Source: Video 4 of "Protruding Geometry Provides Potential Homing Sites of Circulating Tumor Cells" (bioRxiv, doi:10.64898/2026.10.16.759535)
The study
The authors perfuse suspended cells through PDMS-on-glass channels shaped like a branching vessel network, without an endothelial lining, and film how the cells behave under flow in channel segments of different shape. They also knock down adhesion molecules and simulate the flow.

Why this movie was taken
It follows cells under continuous perfusion in a straight channel segment. The view appears to be bright-field, with no fluorescent marker visible. The cell line is not stated for this movie; the paper uses NCI-H69 (human small-cell lung cancer, suspension) and 293T cells, and NCI-H69 is the more likely. No knockdown is mentioned. The frame has two stacked panels separated by a black bar; the paper does not say how they differ. White cursor-like arrows are overlaid to track cells. Channels are 100 µm deep; perfusion is 20 µL/min. Filmed by smartphone on an inverted microscope at 30 frames per second, shown at 0.3× speed. No clock or scale bar is visible, and flow direction is not stated.

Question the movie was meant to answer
How do the cells move and behave relative to one another while carried by flow in a straight channel?

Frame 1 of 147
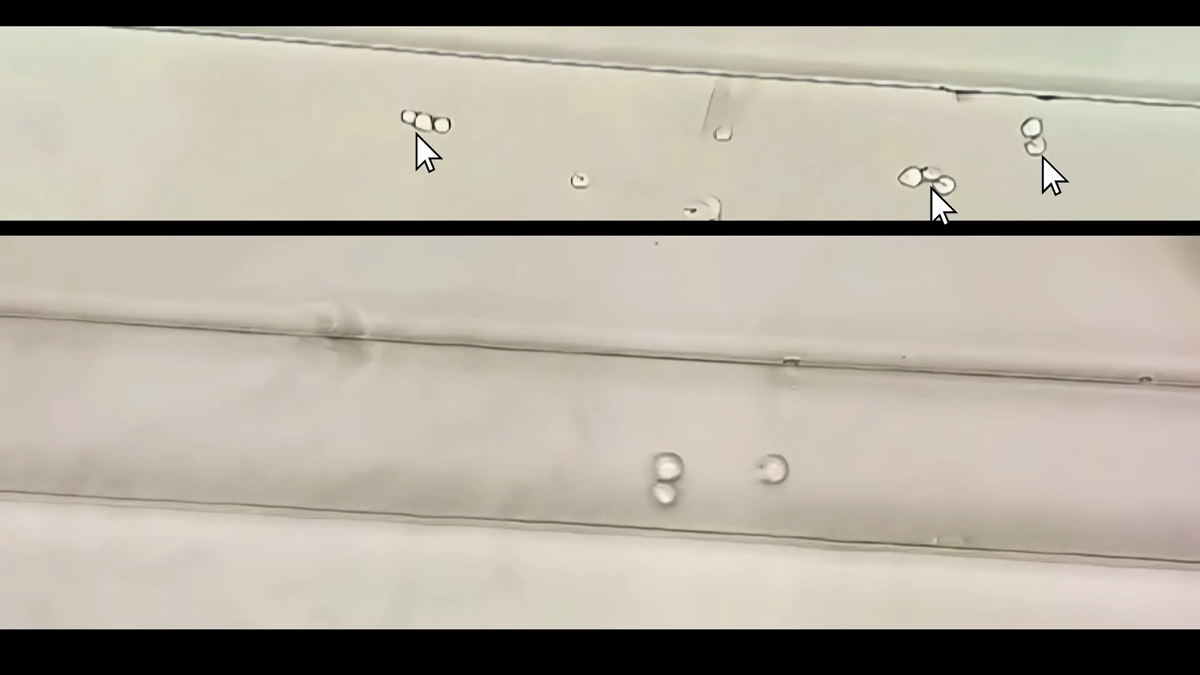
The system is a suspension of probably NCI-H69 small-cell lung cancer cells, standing in for circulating tumor cells, carried through a bare PDMS-on-glass channel. With no endothelium, there are no selectins or other vessel ligands to capture them, so the interactions to watch are between cells, or between cells and the bare wall. NCI-H69 is known to grow in suspension as clusters (PMC12320578), with strong NCAM and only weak cadherin expression (PMC1977548), so its cell-cell bonds need not be mainly cadherin-based. Flow at this scale is expected to be laminar, fastest mid-channel and slowest at the walls. Cells at different positions should therefore travel at different speeds, and the shear should rotate them. That gradient can bring cells into contact, but it also loads their junctions; whether a group persists depends on how adhesion balances that load.

At the start, cells are already grouped. In the upper panel the tracked cells form a nearly linear triplet whose end cells differ in size, a second cluster of about three, and a doublet, with single cells or fragments between them. In the lower panel a doublet lies crosswise between the channel walls, with a single rounded cell about three cell diameters away that carries a small projection on the side facing the doublet. The cells are rounded and unspread, as expected in suspension. One frame cannot show whether touching cells are bonded or merely adjacent, nor which are moving; staying together while tumbling would favor adhesion.

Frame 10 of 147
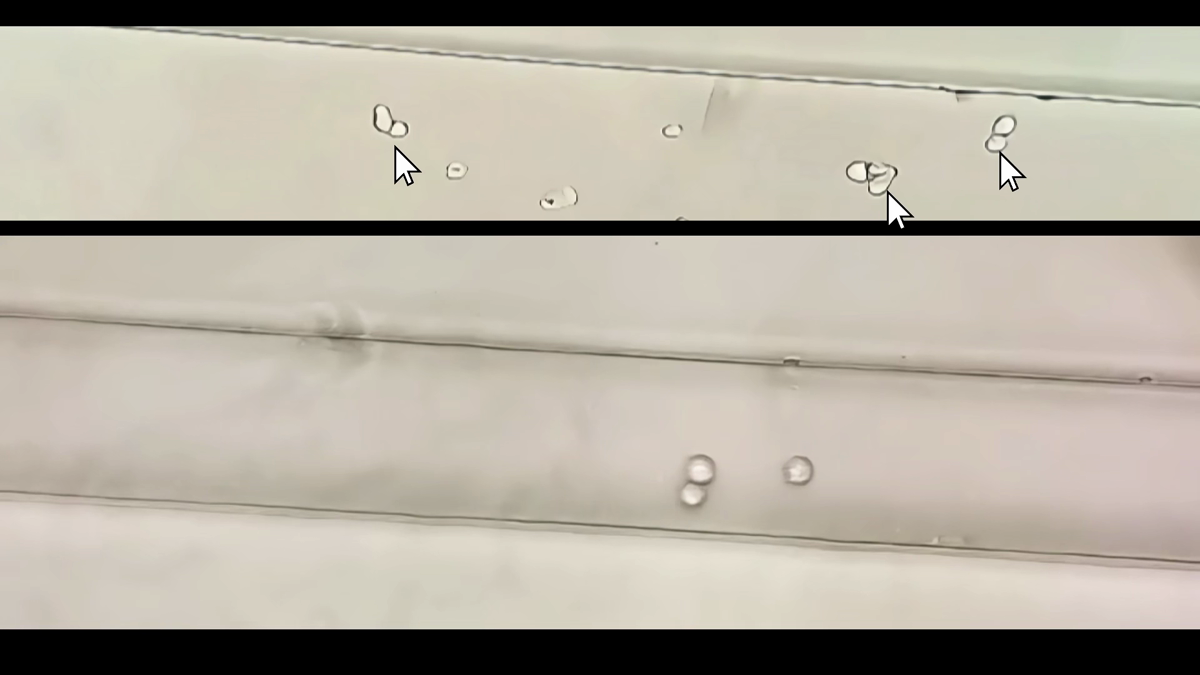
Shear is now turning and folding the multicellular groups, while contact within each group holds. In the upper panel the two fastest single bodies, both farther from the visible wall, travel about four times as far as the tracked doublet nearest it, while a single cell at intermediate distance covers less than twice as much. A laminar velocity gradient predicts this order, although unseen differences in depth could contribute. Within that doublet, the cell farther from the wall moves ahead and the pair tilts. The three-cell cluster likewise compacts as its trailing cell swings around beneath the others, and the linear triplet bends late in the interval, with two cells probably overlapping in projection. Remaining together during this reorientation favors cohesive contacts that also let cells pivot, but no tumble is complete yet, so adhesion is not proven.

In the lower panel, cells travel in the opposite direction on screen. The doublet tilts slightly and gains a little on the single cell ahead, narrowing their gap without contact. No cell is seen arresting at the bare wall.

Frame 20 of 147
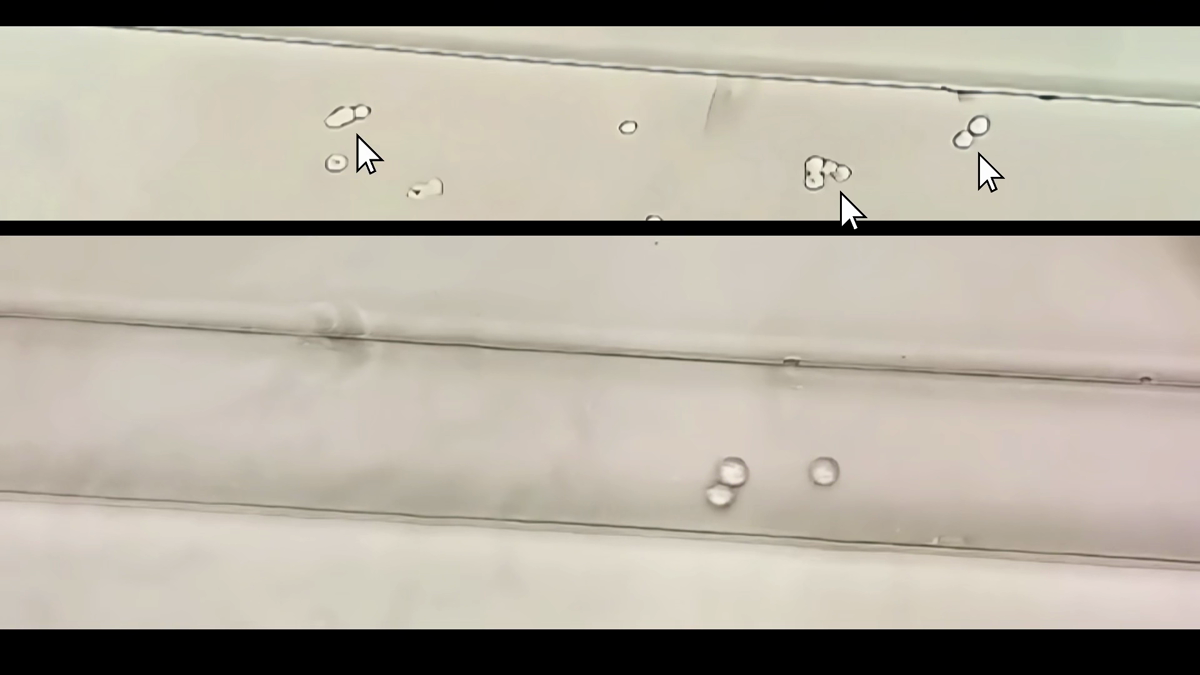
Shear keeps remodelling the multicellular groups without visibly separating them, which further favors adhesive contacts that hold under load yet let cells pivot. In the upper panel the leading triplet probably turns end for end: it folds into a V about half its former length, then reopens nearly flow-aligned with a small end cell at the rear, whereas its smaller end cell led at the start. Overlap within the fold leaves this identity probable rather than certain. The cluster earlier counted as about three now opens to show probably four cells: one emerges below the others, then comes to sit under the leading cell, while another trails. This fits slower fluid near the visible wall and faster fluid away from it. The doublet tilts further toward the flow.

Proximity alone does not cause capture: a faster single cell overtakes the triplet on the side away from the wall without joining it. One partly visible cell lies farthest from that wall yet is among the slowest, so depth or an unseen opposite wall probably also sets speed.

In the lower panel the doublet stays paired, tilts more and slowly gains on the single cell, still without contact.

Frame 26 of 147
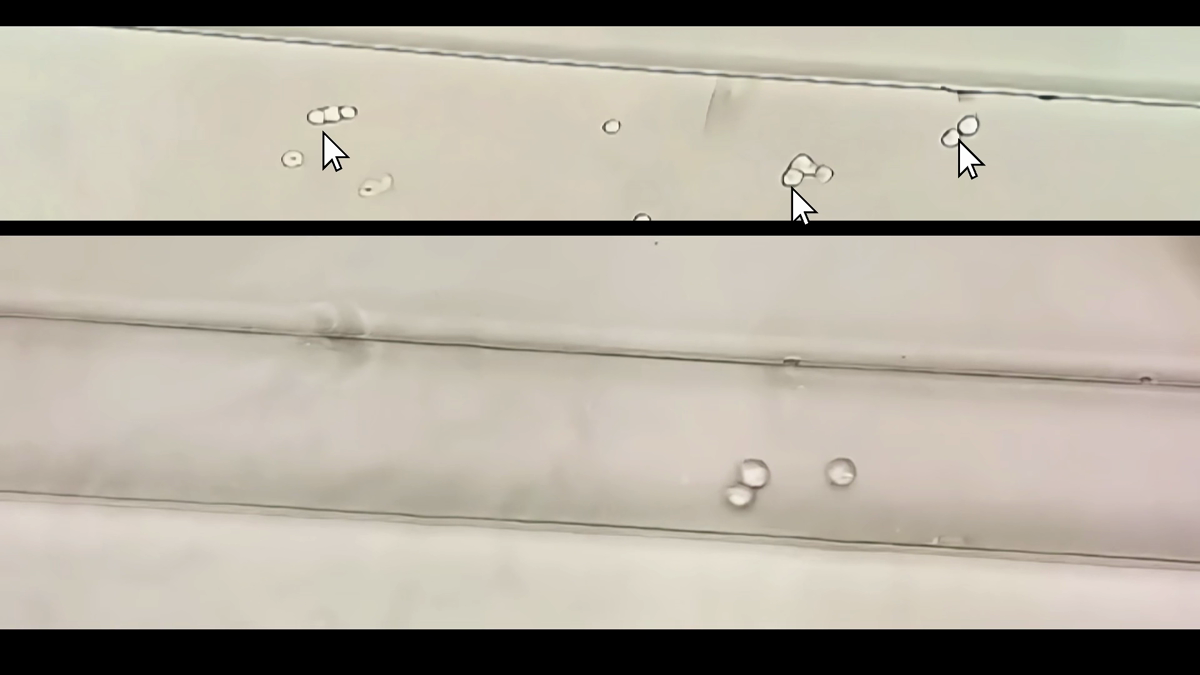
Shear is opening the clusters and lining them up with the flow, and the cells still hold together. In the upper panel the triplet again shows three distinct cells in a nearly straight, flow-aligned chain. Its earlier two-lobed look was therefore probably overlap rather than a lost cell, and the smaller end cell lies at the rear, supporting an end-for-end turn with contacts intact. Elongated bodies in shear are known to linger in this flow-aligned orientation, where the flow turns them least.

In the four-cell cluster, the cell farther from the visible wall slides out from beneath its partner and takes the lead, as expected if it sits in faster fluid. The trailing cell stays attached, leaving an open arch. Only three outlines are clear, so the fourth cell is probably overlapped, though one frame cannot confirm this. Pivoting without separation fits a few flexible adhesive contacts.

The faster single cell is now clear of the triplet, so this pass ended without capture. In the lower panel the doublet stays paired and barely narrows its gap to the single cell.

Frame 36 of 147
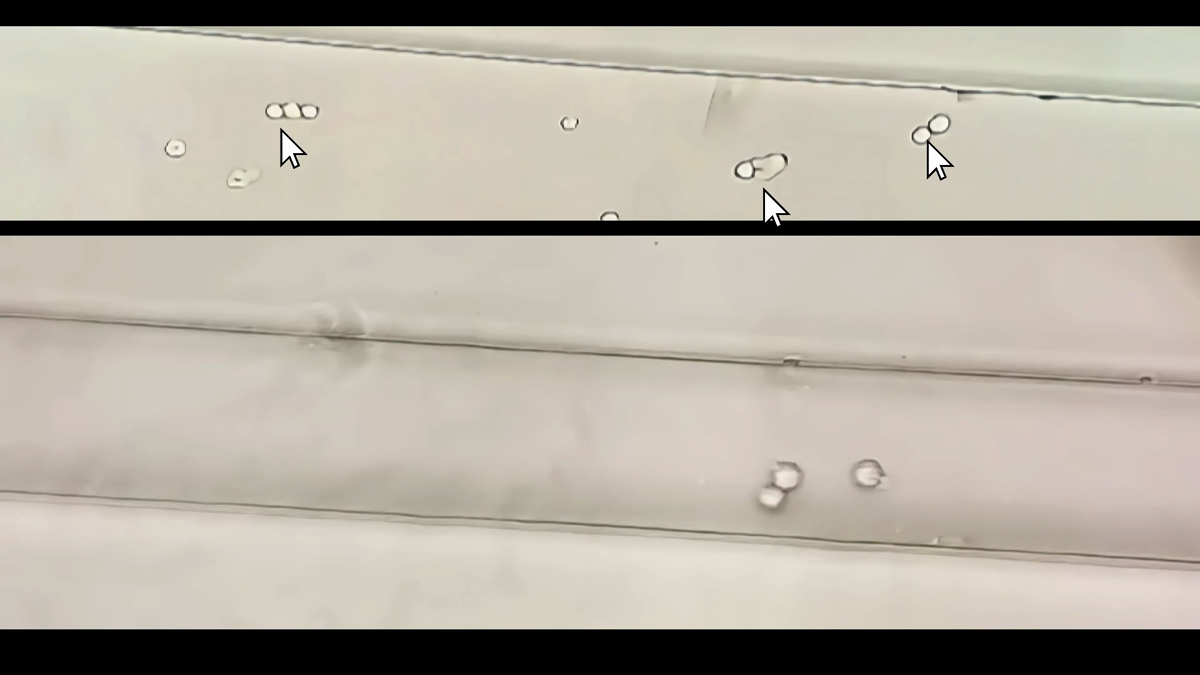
Cells at different speeds keep passing one another without forming new groups. In the upper panel a paler, irregular cell or fragment overtakes the triplet on the side away from the wall and stays separate. It and the earlier overtaking cell travel about three times as far as the triplet, while a lone cell at a similar distance from the wall keeps the triplet's pace. Position in the flow, probably including depth, therefore seems to set speed more than group size. Passes this fast and distant give adhesion molecules little chance to bind.

The four-cell cluster folds again. Its open arch closes early in the interval, leaving one clear leading cell and an elongated rear body, probably cells stacked in projection. No released cell appears nearby, so out-of-plane pivoting fits better than detachment.

The triplet stays nearly flow-aligned, and the near-wall doublet barely turns. In the lower panel the doublet again gains slightly on the single cell, without contact.

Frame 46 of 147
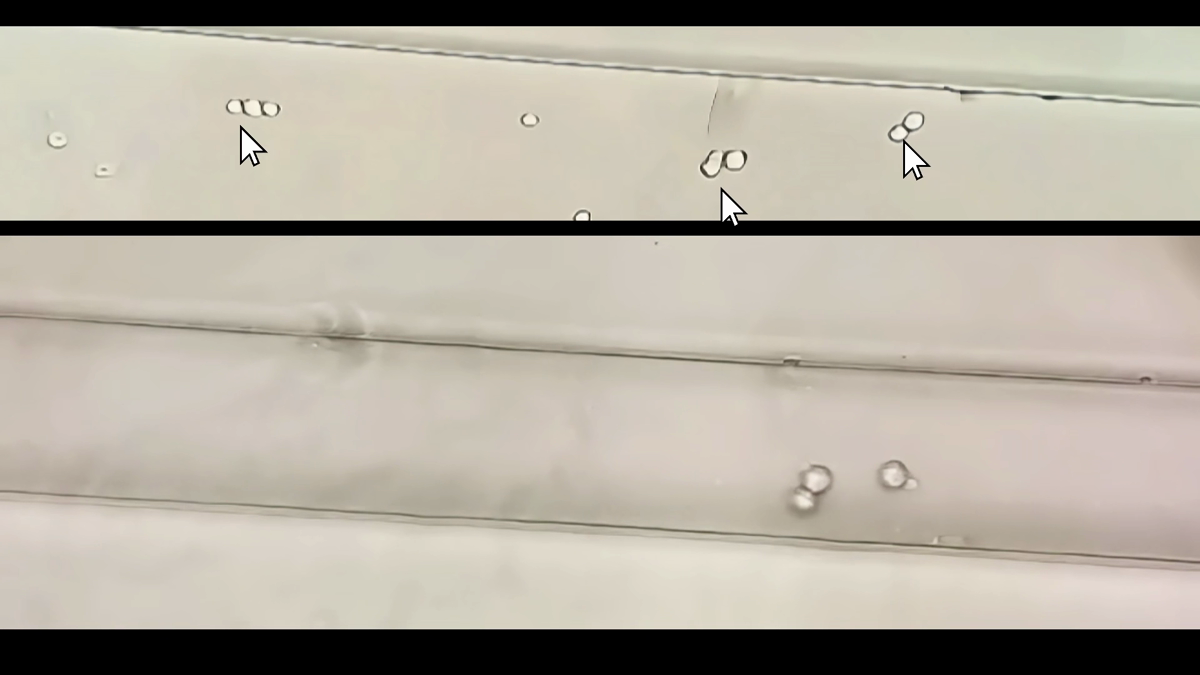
Flow keeps refolding the four-cell cluster while its members stay together, further evidence for contacts that hold but pivot. Early in the interval the arrangement switches: the single rounded cell that led gives way to an elongated, probably two-cell unit in front, with a rounded outline, perhaps also overlapping cells, behind. The front unit then turns more across the flow and the two parts draw close. The leader could have been overlapped or overtaken by a pivoting neighbour, so cell identities are uncertain, but no released cell appears nearby.

The triplet stays flow-aligned and the lone cell keeps its pace, so their wide spacing barely changes. The near-wall doublet covers less distance, and the fast cell and pale fragment run ahead without joining the triplet, consistent with local flow setting speed.

In the lower panel, the doublet stays paired and gains slightly. The "single" cell now clearly carries a small body on its leading side, probably a bleb or attached fragment brought into view by rotation, not a newly captured cell.

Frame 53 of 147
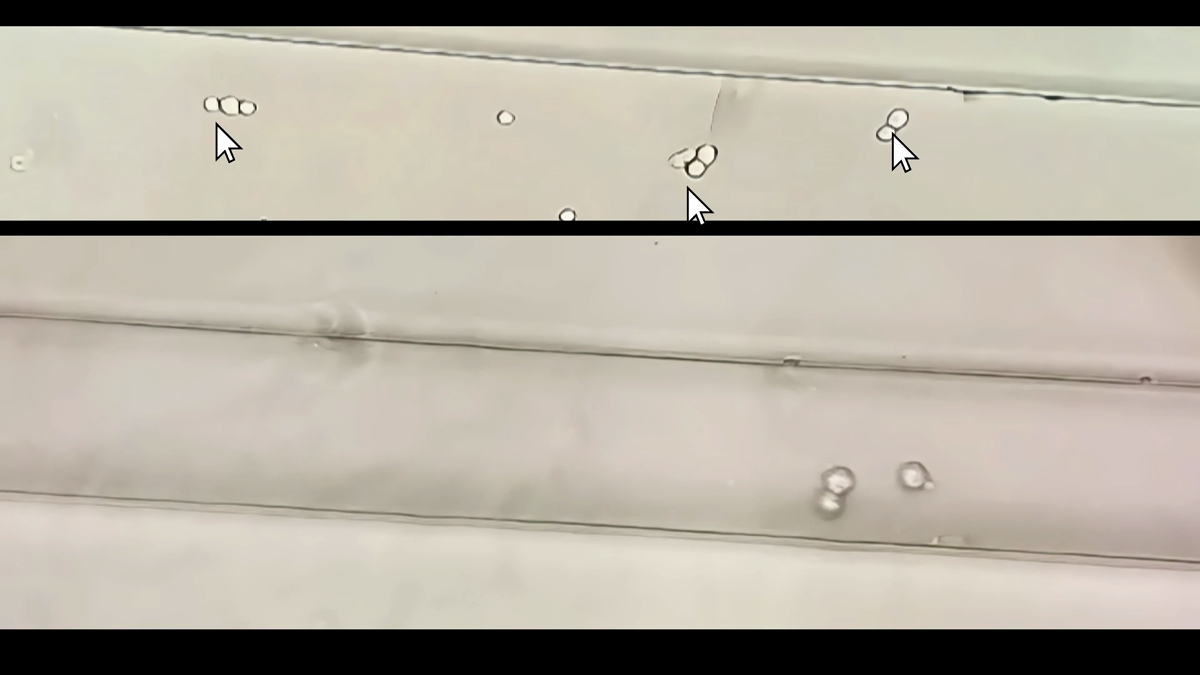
The four-cell cluster keeps refolding under shear, now into a compact triad with its members still touching. Three outlines are separable where two dominated before: a pale, elongated cell leads, and two sharply outlined cells sit side by side behind it, one nearer the visible wall. The front cell's low contrast and partial overlap suggest it lies at a different depth. That supports the earlier reading that cells pivot out of plane and hide behind one another; a fourth is not resolved. No released cell appears nearby, so contacts that hold but allow pivoting remain the best explanation.

The triplet stays flow-aligned and the lone cell keeps its pace, while the near-wall doublet lags without clearly turning.

In the lower panel the doublet turns slightly back toward crosswise as its trailing cell catches up, although that cell sits nearer a side wall. The lateral gradient alone would make it lag, so shear across the channel depth probably contributes. The single cell's small body stays attached, and the gap between doublet and single cell barely narrows.

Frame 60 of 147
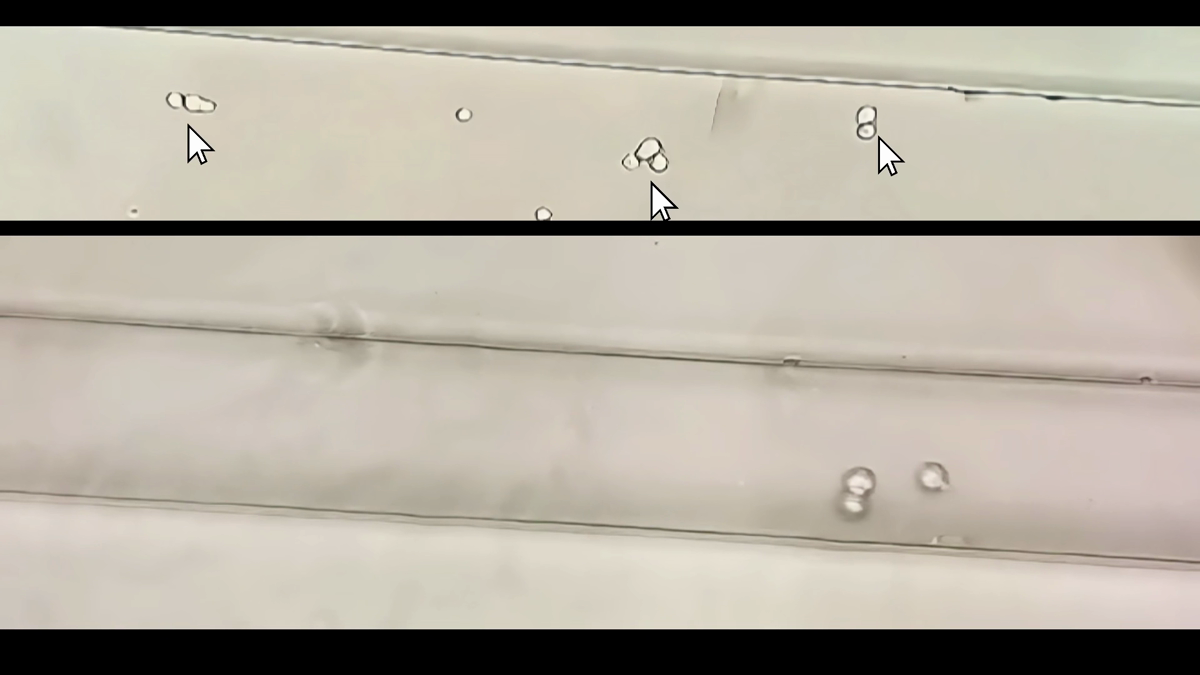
Shear is still rotating the groups without breaking them, now in a sense the side-wall gradient alone does not explain. In the upper panel the near-wall doublet swings back from oblique to crosswise: the cell nearer the wall catches up with its partner, although slower fluid there should hold it back. The side-to-side spacing of its cells changes little while their spacing along the flow vanishes, which fits tumbling driven by shear across the channel depth. The lower-panel doublet turns further toward crosswise in a similar way.

The four-cell cluster pivots too. A fourth outline probably appears briefly between the pale leader and the rear pair, supporting the earlier count. The cluster then opens into an arch, with the wall-side cell moving forward and its neighbour falling to the rear, all still in contact.

The triplet's two trailing cells now merge in outline, as in its earlier two-lobed view, so overlap is likelier than loss. A small fast body passes below without joining.

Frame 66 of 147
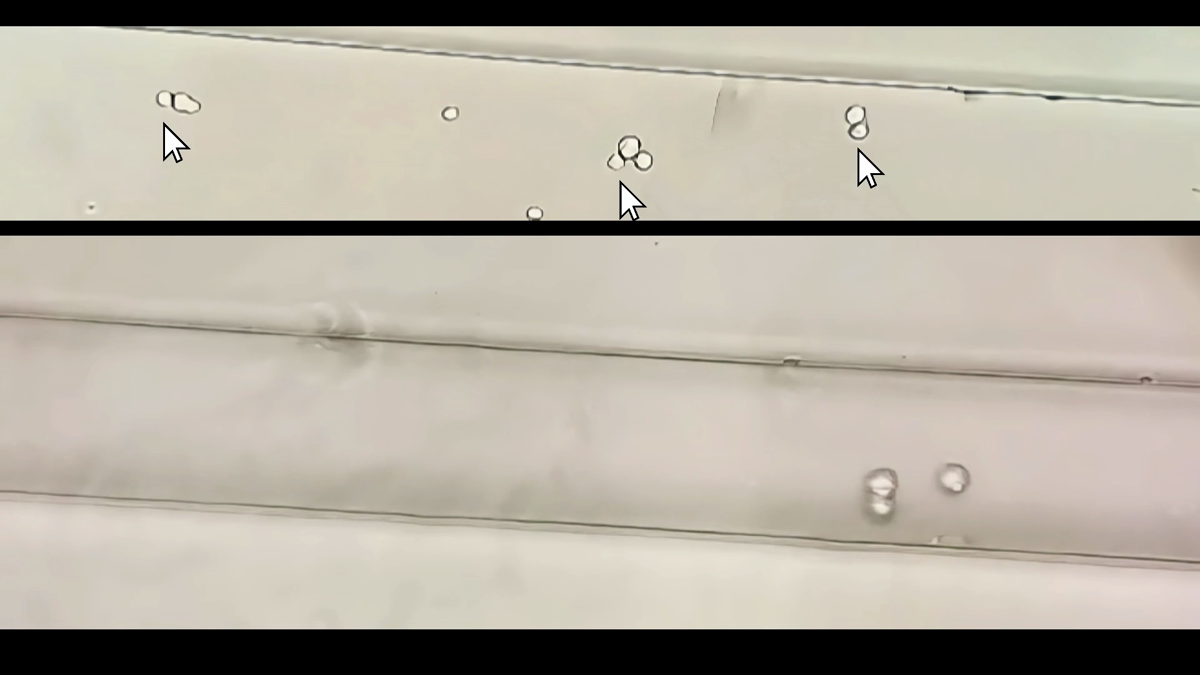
Shear carries the doublets' rotation on, and their contacts hold. In the upper panel the near-wall doublet passes through crosswise: its wall-side cell, which had only drawn level, now leads slightly. The turn is small, but it continues in the sense opposite to that expected from the side-wall gradient, which supports shear across the channel depth as a contributor. The lower-panel doublet reaches nearly straight across the flow as its trailing cell catches up, and the pair gains only marginally on the single cell, without contact.

In the four-cell cluster, the apex cell of the arch advances relative to the two cells flanking it, and its outline rounds up. A hidden partner is probably shifting behind it, since only three cells are clear and none is seen leaving. Hinge-like movement with intact contacts again fits adhesion.

The triplet keeps its two-lobed outline and the lone cell's pace. The small body travels about three times as far as they do, while the cell farthest from the visible wall is about as slow as the doublet nearest it, so lateral position alone does not set speed.

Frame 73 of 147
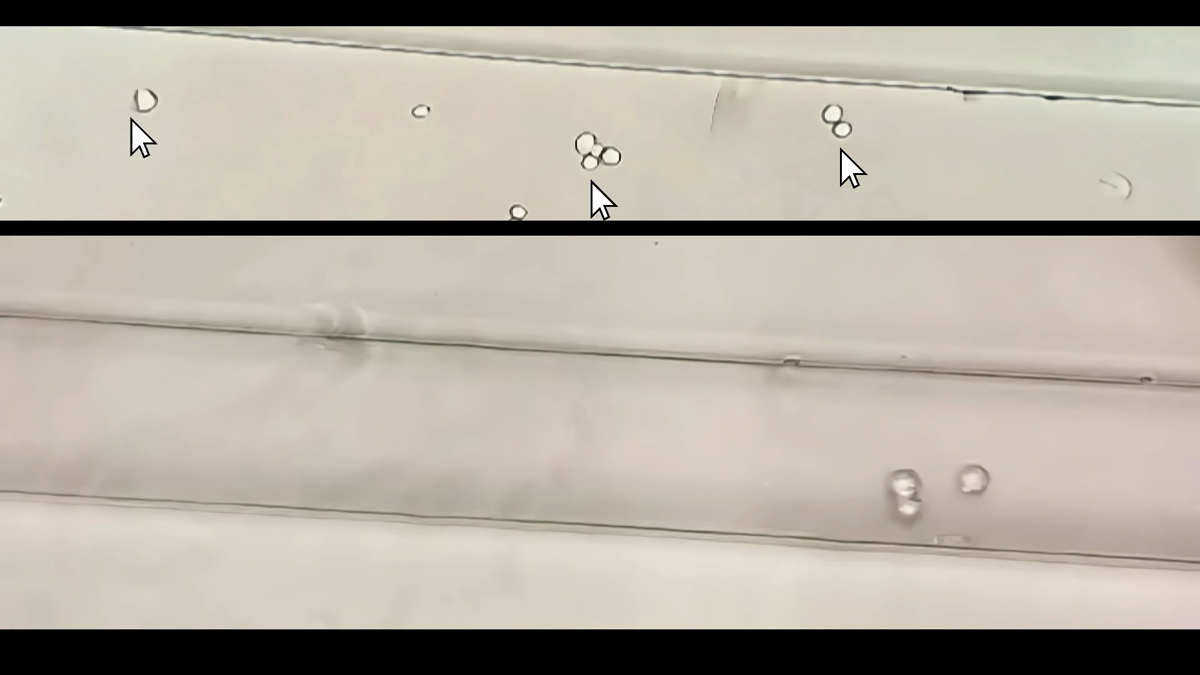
Shear across the channel depth now appears to tip whole groups through the viewing direction, with cells still held together. The triplet's two lobes collapse into one angular outline about the size of a single large cell, while it roughly keeps the lone cell's pace. No released cell appears, so the chain has probably turned nearly end-on, stacking its cells along the line of sight. Rotation in the channel plane alone could not hide it this way.

The four-cell cluster now reveals all four outlines: as the wall-side apex cell moves ahead into the lead, a small cell emerges behind it and lies among the other three. This confirms the hidden partner, and the neighbours stay in contact as they rearrange, favoring adhesion that permits pivoting.

The near-wall doublet turns on, its wall-side cell leading more clearly. The pair overlaps less yet keeps a narrow contact, fitting a rotation with a depth component. In the lower panel the doublet has perhaps just passed crosswise, gaining slightly on the single cell without contact. The single cell's small body crosses its face from the leading toward the trailing side, so that cell is rolling.

